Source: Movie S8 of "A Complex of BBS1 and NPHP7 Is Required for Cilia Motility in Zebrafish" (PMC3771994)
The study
The authors inject morpholinos into one-cell zebrafish embryos to knock down bbs1 and nphp7.2, the fish relatives of two human genes linked to inherited disorders that include cystic kidney disease. They then examine the embryos, their kidneys (pronephros) and their cilia.

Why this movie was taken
It is one of a set of live recordings along the pronephric tubule of control and morpholino-injected embryos. This one shows an anterior part of the tubule in an embryo given nphp7.2 morpholino (0.2 mM), at about 55 hours post-fertilization; a p53 morpholino was co-injected to limit nonspecific effects. The transgene βact:Arl13b-GFP labels cilia, shown here in greyscale. The embryo was treated with BDM to remove the interfering signal of blood flow and mounted in agarose. Single panel, confocal, 30 frames per second, replayed in real time; 60 frames, so about 2 s. No clock is printed. Scale bar 10 µm. The frames do not mark which end is anterior.

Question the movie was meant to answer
What do the cilia in this part of the tubule do over time, and do they all behave alike?

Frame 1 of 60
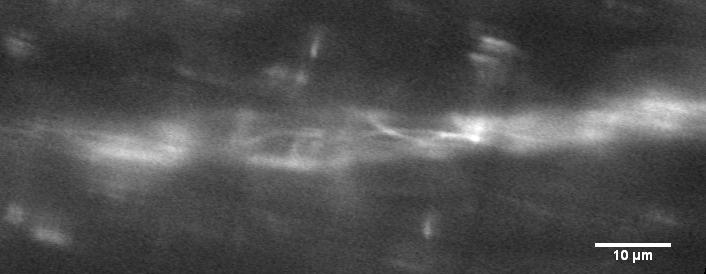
The pronephric tubule is an epithelial tube whose cells send motile cilia into a shared lumen. In the wild-type fish pronephros, single cilia and the bundles of multiciliated cells beat by dynein-driven sliding of microtubule doublets, moving filtrate toward the cloaca; when beating fails, fluid can back up and the tubule can swell into cysts. The human counterpart of nphp7.2, GLIS2, encodes a zinc-finger transcription factor, so any effect of the knockdown on cilia is probably indirect. The recording asks whether cilia here still beat, and whether neighbours do so alike. BDM stops the heart by inhibiting muscle contraction and should largely spare axonemal dynein.

Knocked-down cells have still built cilia: Arl13b-GFP, which marks the ciliary membrane, fills a continuous band about 5–8 µm wide along the lumen. Most cilia run lengthwise and overlap in hazy bundles, probably including multiciliated tufts, but a few resolve as sharp filaments, notably a slender strand ending in a bright spot mid-tubule. The haze could come from beating during the exposure or from cilia out of focus, so one frame cannot tell moving from still. Short rods a few micrometres long outside the lumen are probably cilia of neighbouring tissues, and may serve as stationary references.

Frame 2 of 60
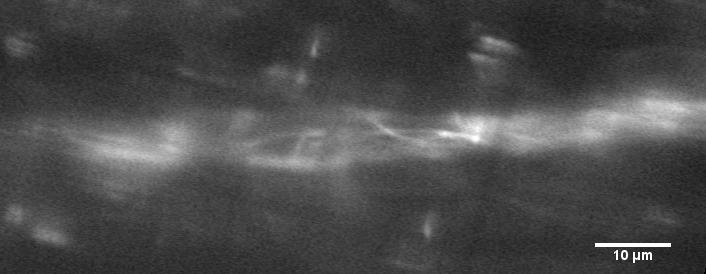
Over 33 ms most of the resolvable cilia stay where they were, suggesting that at least some in this knocked-down tubule are not making full strokes. In wild-type pronephros, cilia are reported to beat at roughly 20 Hz or faster, so one frame would cover most of a cycle and a beating cilium would usually be caught in a new position. Here the slender mid-tubule strand keeps its course and bend, and only the bright spot at its end changes, now looking slightly forked. A cilium beating near 30 Hz could also reappear in place, so one interval does not prove paralysis.

Other cilia may be shifting slightly: a fine filament among the looped cilia beside this strand is drawn more sharply, and the neighbouring bundle shows a crisper streak. These changes are small and could be slight bending or noise. The dense haze at the other end keeps its overall outline, which fits either static overlapping cilia or beating blurred within each exposure. The rods outside the lumen stay put, so the tissue itself has not moved.

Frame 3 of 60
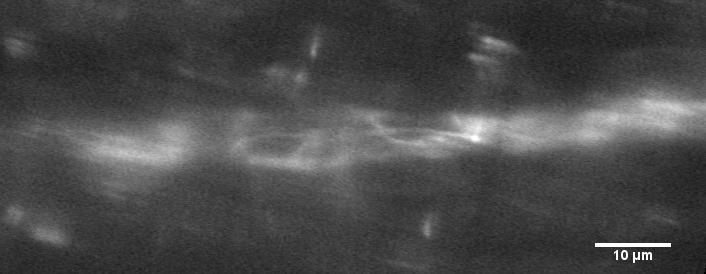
At least some cilia in this knocked-down tubule are moving. The slender mid-tubule strand bows more deeply, its middle displaced by somewhat under 1 µm, and the bright segment leading to its end spot resolves into two finer, diverging filaments. The hooked filament among the neighbouring looped cilia is no longer distinct, leaving a smoother oval outline. The rods outside the lumen hold still, so tissue drift cannot explain this. This corrects my earlier suggestion that the strand was keeping its place.

A bend that changes within 33 ms fits dynein-driven sliding in the axoneme, but cilia could also be pushed passively by beating neighbours or moving fluid, and a filament can vanish by leaving focus. The displacement is small for a full stroke, though a fast beat is undersampled here. The dense bands at both ends keep their outlines, with one losing its crisp streak, so whether those cilia beat remains unresolved.

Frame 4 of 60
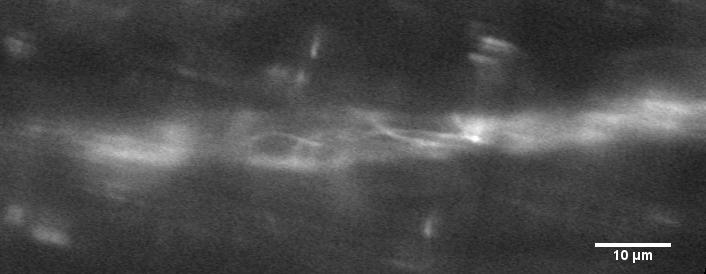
The slender mid-tubule cilium has bent back. The deep bow of the previous frame relaxes, and the strand's near-middle shifts by roughly 0.7 µm toward a straighter, slanting course. A reversal within 33 ms fits an oscillating axoneme, with dynein sliding alternating between opposite sides, better than slow drift, although pushing by beating neighbours could also produce it. The bright end spot hardly moves while the shaft does, so it may be near an anchored base or simply where cilia overlap. The shaft now looks like two filaments diverging from a shared stretch, so more than one cilium may contribute.

Among the looped cilia, the filament along the roof is sharp again, but it has changed course: two frames ago its far part lay nearly lengthwise, and now it slants down across the loop and ends in a thin tail about 1 µm lower. That looks like a cilium swinging, though a neighbour coming into focus could mimic it. These changes suggest repeated motion, but at this sampling they give no frequency. The dense bands at both ends still keep their outlines, leaving their activity unresolved.

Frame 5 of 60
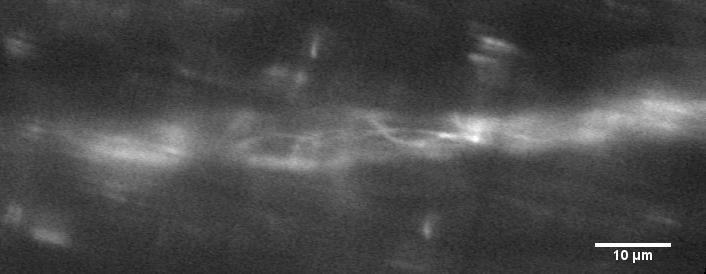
The slender mid-tubule cilium bends again: its shaft bows about 0.6 µm from its straighter course in the previous frame, back toward the deep curve of two frames earlier. Bow, relaxation and bow over about 67 ms strengthen the case for repeated oscillation, probably driven by dynein. Alternation from frame to frame could reflect a beat near 15 Hz, but a faster beat sampled at 30 frames per second could look the same.

At least two cilia now seem to contribute here. A straighter filament brightens toward the end spot, and a faint line in the same direction crosses the bowed shaft, while the shaft itself curves away. Their different shapes suggest that neighbours are not bending in unison, although they may lie at different depths.

The hooked filament loses its tail again, and the bundle at one end regains a crisp streak, hinting at movement within the haze. Its envelope barely changes, so large strokes there remain unproven.

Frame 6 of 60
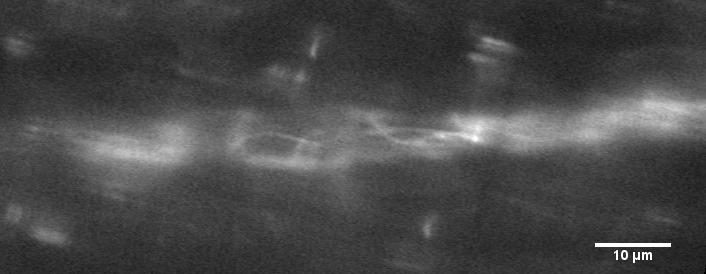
The looped cilia now show the clearest movement. A thin filament along the roof of the loop lay nearly lengthwise in the previous frame; it now slants down across the loop, its far part shifted by about 1 µm while the near part hardly moves. That looks like a cilium bending or swinging about a relatively fixed point, although a neighbouring filament coming into focus could mimic it. The same slant was present in frame 4 and largely gone in frame 5, which suggests a repeating swing, though 30 frames per second cannot separate about 15 Hz from faster aliases.

In the slender mid-tubule group, a straighter filament and a bowed one now appear together, enclosing a narrow gap before meeting at the bright spot. This supports at least two cilia, so some of the bow-and-relax I attributed to one shaft may have been different cilia becoming visible. One dense bundle loses its crisp streak again, but its outline holds, leaving stroke size there unresolved.

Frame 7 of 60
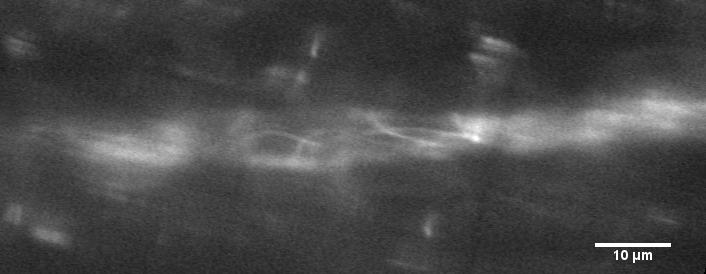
The slender mid-tubule cilium bends back again. Its bow straightens into a slanting shaft, with the deepest part moving about 0.7 µm, while the neighbouring filament keeps a nearly lengthwise course to the bright spot. The two now diverge from a shared stretch, much as in frame 4. One moving while its neighbour stays nearly still supports unequal behaviour, and probably active dynein-driven bending of the shaft, though a passive push remains possible.

The 15 Hz suggestion from simple alternation now looks weaker: the slanting form returns after three frames, and the hooked filament, due to fade, stays distinct. A three-frame repeat would fit about 10 Hz or an undersampled beat near 20 Hz, but so few cycles cannot establish either.

The loop also shortens at the end I took as relatively fixed, so its filament may not simply pivot there. The dense bundles keep their outlines, and the rods outside the lumen stay put.

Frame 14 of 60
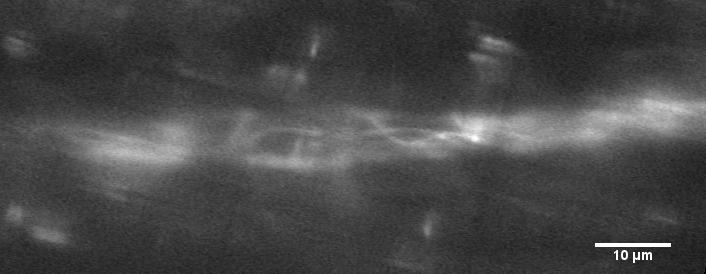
Mid-tubule cilia are still moving about 0.23 s later, while the roof filament of the loop is settling, so this knocked-down stretch is neither fully paralysed nor uniform. In the mid-tubule group, one shaft again curves away from a straighter neighbour, enclosing a narrow gap before they meet near the bright spot. The spot stays almost fixed while the shaft changes shape, which supports bending about an anchored or crowded region, probably driven by dynein.

The loop's thin roof filament slants across once more in frame 10, then lies nearly lengthwise and fainter for the last 0.1 s. Its middle has meanwhile moved about 0.6 µm away from the loop's floor, which stays put. The cilium may have stopped swinging and relaxed outward, or a change in focal depth may now show a different filament. This weakens both the alternate-frame and three-frame repeats I suggested for the loop. A hazy slanted band beside the loop strengthens late in the interval, perhaps another cilium entering focus.

The dense bundles keep their envelopes, so cilia there are making very small strokes, are still, or lie too far out of focus to judge.

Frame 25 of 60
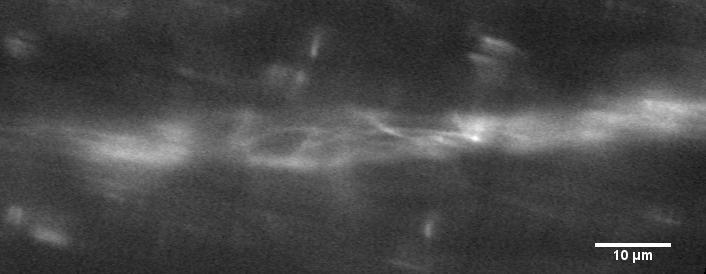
The mid-tubule cilium keeps beating within the same small range about 0.37 s later, so this knocked-down stretch shows sustained motion with no visible stall or growth in stroke there. Its shaft goes from slanting to bowed, through an intermediate shape, and back to slanting over 0.1 s, shifting by about 0.6 µm while the bright spot holds still. The slant recurs as it did in frames 4 and 7, so a repeat of about three frames again looks possible for this cilium. A regular return favours dynein-driven beating over passive jostling. The apparent rate is about 10 Hz, but a true 20 Hz beat would look the same.

The loop behaves differently. Its roof filament stays nearly lengthwise throughout, without the 1 µm swing of the first third of a second, and has settled about 1 µm farther from the floor than at the start, leaving a wider oval. It has probably stopped swinging, unless it has left focus and another filament now forms the roof. A short crosswise segment inside the loop still comes and goes, without a clear rhythm. The dense bundles at both ends keep their envelopes and show little change from frame to frame, so activity along the tubule looks unequal, although haze could hide small movements.

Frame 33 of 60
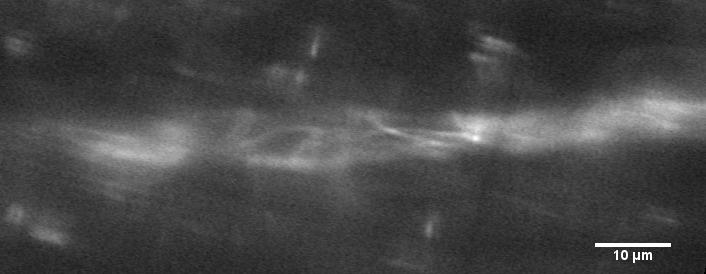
Cilia in this knocked-down stretch are still beating about 0.27 s later, with no visible stall, recruitment or loss of stroke. The mid-tubule cilium goes from a partial bow to its deepest bow of this cycle, then relaxes back to the slant over 0.1 s, its shaft moving roughly 0.8 µm while the bright spot stays put. Return to the same shapes suggests a dynein-driven cycle still running within a small range, though whether the knockdown limits that range needs a control.

The exact three-frame repeat I favoured now looks too strict: it would have put the slant two frames earlier, where the shaft is bowed instead. The true rate is probably not exactly 10 or 20 Hz, or the rhythm wanders.

The straighter neighbour holds its thin course to about 0.1 µm, so it may not be beating. The bright patch beside it near the spot is what moves: it jumps sideways by more than 1 µm between frames and back, so it probably belongs to the cycling shaft or another moving cilium crossing over. The loop keeps its oval. The dense end bundles show only shifting streaks within broadly stable envelopes, so any beating there must be slight or hidden by haze.

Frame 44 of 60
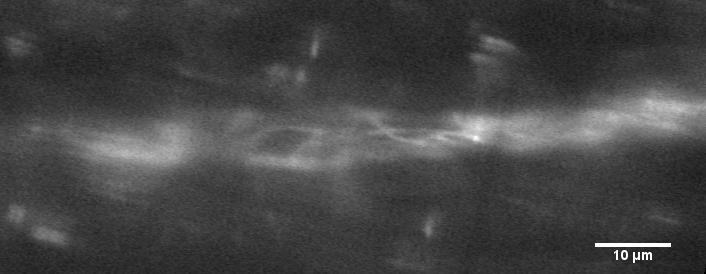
The mid-tubule cilium of the knocked-down tubule is still cycling about 0.37 s later, and its stroke is not fixed. Early in this interval the shaft reaches its deepest bow so far, about 1.5 µm from the slant it held 0.1 s before, and then returns to a more usual range. Over the last 0.1 s it relaxes from a bow through an intermediate curve to the slant, then begins to bow again, moving about 0.6–0.8 µm beside a fixed bright spot. Repeated passage through the same shapes, more than a second after the first bow, favours a self-sustaining dynein-driven beat over a chance push. The return still takes roughly three frames, but undersampling leaves the true rate open.

The bright segment on the straighter neighbour splits into two short, offset strands in one frame. The neighbour's thin course stays put within about 0.1 µm meanwhile, so a moving cilium probably crosses it.

At the far end of one dense bundle, a short luminal filament that was invisible earlier in the second becomes sharp and flickers. It has more likely entered focus than begun to beat. A crosswise segment briefly reappears inside the loop. The dense bundles themselves keep their envelopes.

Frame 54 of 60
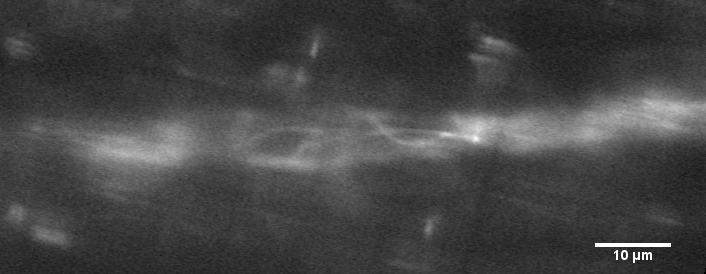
The knocked-down stretch remains in the same state about 0.33 s later, with its resolvable cilia moving in place and no sign of stopping or widening their strokes. In the mid-tubule group, the shaft passes from slanting to deeply bowed over the last 0.1 s, opening a gap beside its straighter neighbour while the shared bright spot stays put. That range matches the earlier cycles, as expected of sustained dynein-driven beating.

The loop now looks more active than I suggested when I said it keeps its oval. A crosswise segment stands up from its floor for two frames, shortening the dark space, then gives way to a wider space with a sloping end. This is probably a cilium swinging through the loop, although moving in and out of focus could contribute.

The dense bundles keep their envelopes, so their beating is still unresolved. Whether these small strokes propel fluid cannot be judged without a flow tracer.

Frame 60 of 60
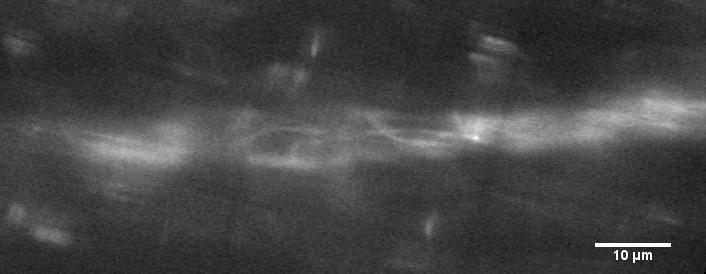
The knocked-down tubule ends the 2 s recording with movement still confined to a few places. Over the last 0.1 s the mid-tubule shaft passes from the slant to a deep bow, then starts relaxing again, while the bright spot stays put. At its deepest the shaft carries a second, opposite curve nearer the spot, and one frame later the lowest point of the bow lies about 2 µm closer to it. Over the same frames the bright patch beside the spot steps more than 1 µm the other way, away from the spot. This could be a dynein-driven bend travelling along the axoneme, but the two shifts disagree and the beat is undersampled, so neither gives its direction or says which end is the base.

The loop's crosswise segment comes and goes again, supporting repeated movement there. The cilia therefore are not all paralysed, nor do they all beat alike. A sharp lengthwise streak in the bundle beyond the bright spot has kept its place to about 0.1 µm for 2 s, and most of the dense band has hardly changed. In the study's control recording of the anterior tubule, nearly the whole luminal band changes from frame to frame. Much of this lumen therefore appears to hold still or barely moving cilia, although out-of-focus haze could hide small strokes.

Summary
Cells lining the pronephric tubule project motile cilia into a shared lumen. In wild-type fish, dynein-driven beating of these cilia moves filtrate toward the cloaca. Arl13b-GFP shows that this nphp7.2-knockdown tubule still carries many cilia, mostly lengthwise and crowded.

Only a few of them visibly move. A mid-tubule shaft bows by 0.07 s, straightens to a slant by 0.10 s, and repeats the bow and slant through 1.97 s. It usually shifts 0.6–0.8 µm, and about 1.5 µm at its largest (frames 33–36), while its bright end stays fixed. A bright patch near that end makes about 14 returns between frames 19 and 58 (0.60–1.90 s), or one per 2.8 frames. This replaces my strict three-frame repeat and favours active beating over passive jostling.

The loop's roof filament swings about 1 µm in frames 4–10, then settles flat and about 1 µm farther out by frame 20. A crosswise segment inside the loop keeps coming and going without a clear rhythm. Dense bundles show only local streaks that flicker. Rods outside the lumen hold still to about 0.1 µm, ruling out tissue drift.

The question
Some cilia beat repeatedly, and they do not all behave alike. The mid-tubule shaft cycles through the whole movie. The straighter filament beside it, and a sharp streak in the bundle beyond the bright spot, keep their places to about 0.1 µm for 2 s and are probably immotile or nearly so. The loop changes irregularly, and its roof filament appears to stop swinging, although a change of focus could look the same.

By one measure, only about 12% of the bright luminal area fluctuates clearly above noise here. In the study's control anterior tubule the figure is about 98%, and in its other nphp7.2 morphant recording of this region it is under 1%. In wild-type embryos carrying this transgene, all cilia in one tubule segment were reported motile at 24 hours (PMC7112233). The comparison supports widespread loss of movement with a few active spots. It rests on single recordings, and this field is hazier than the control, so small strokes out of focus could be missed. The movie has no flow tracer, so it cannot show whether filtrate moves.

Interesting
1. The mid-tubule cilium's apparent rate is about 11 Hz, but sampling at 30 frames per second could also produce this from about 19 Hz, near reported wild-type rates. The rhythm is fairly certain and the true rate is not. This cilium might beat at a normal rate while most of its neighbours hardly beat. Imaging at 200 or more frames per second, beside controls, would decide.

2. Which way the bend travels is unknown. The bow's lowest point moves toward the bright spot in frames 3–4 and 59–60, while the bright patch beside the spot steps away from it cycle after cycle. Aliasing can reverse either. Fast imaging with a basal-body marker would show direction and base.

3. Motion here is patchy: the clear rhythm is confined to about 10 µm of tubule, whereas in the control one apparent rhythm spans 20 µm or more. Knockdown might silence cilia cell by cell or break their coordination. Overexpressed Arl13b can itself lengthen zebrafish cilia and reduce beat amplitude (PMC5383854), but the control carries the same transgene and moves freely. Fast volumetric imaging of control, knockdown and rescued embryos, with luminal beads, would link stroke and timing to flow.

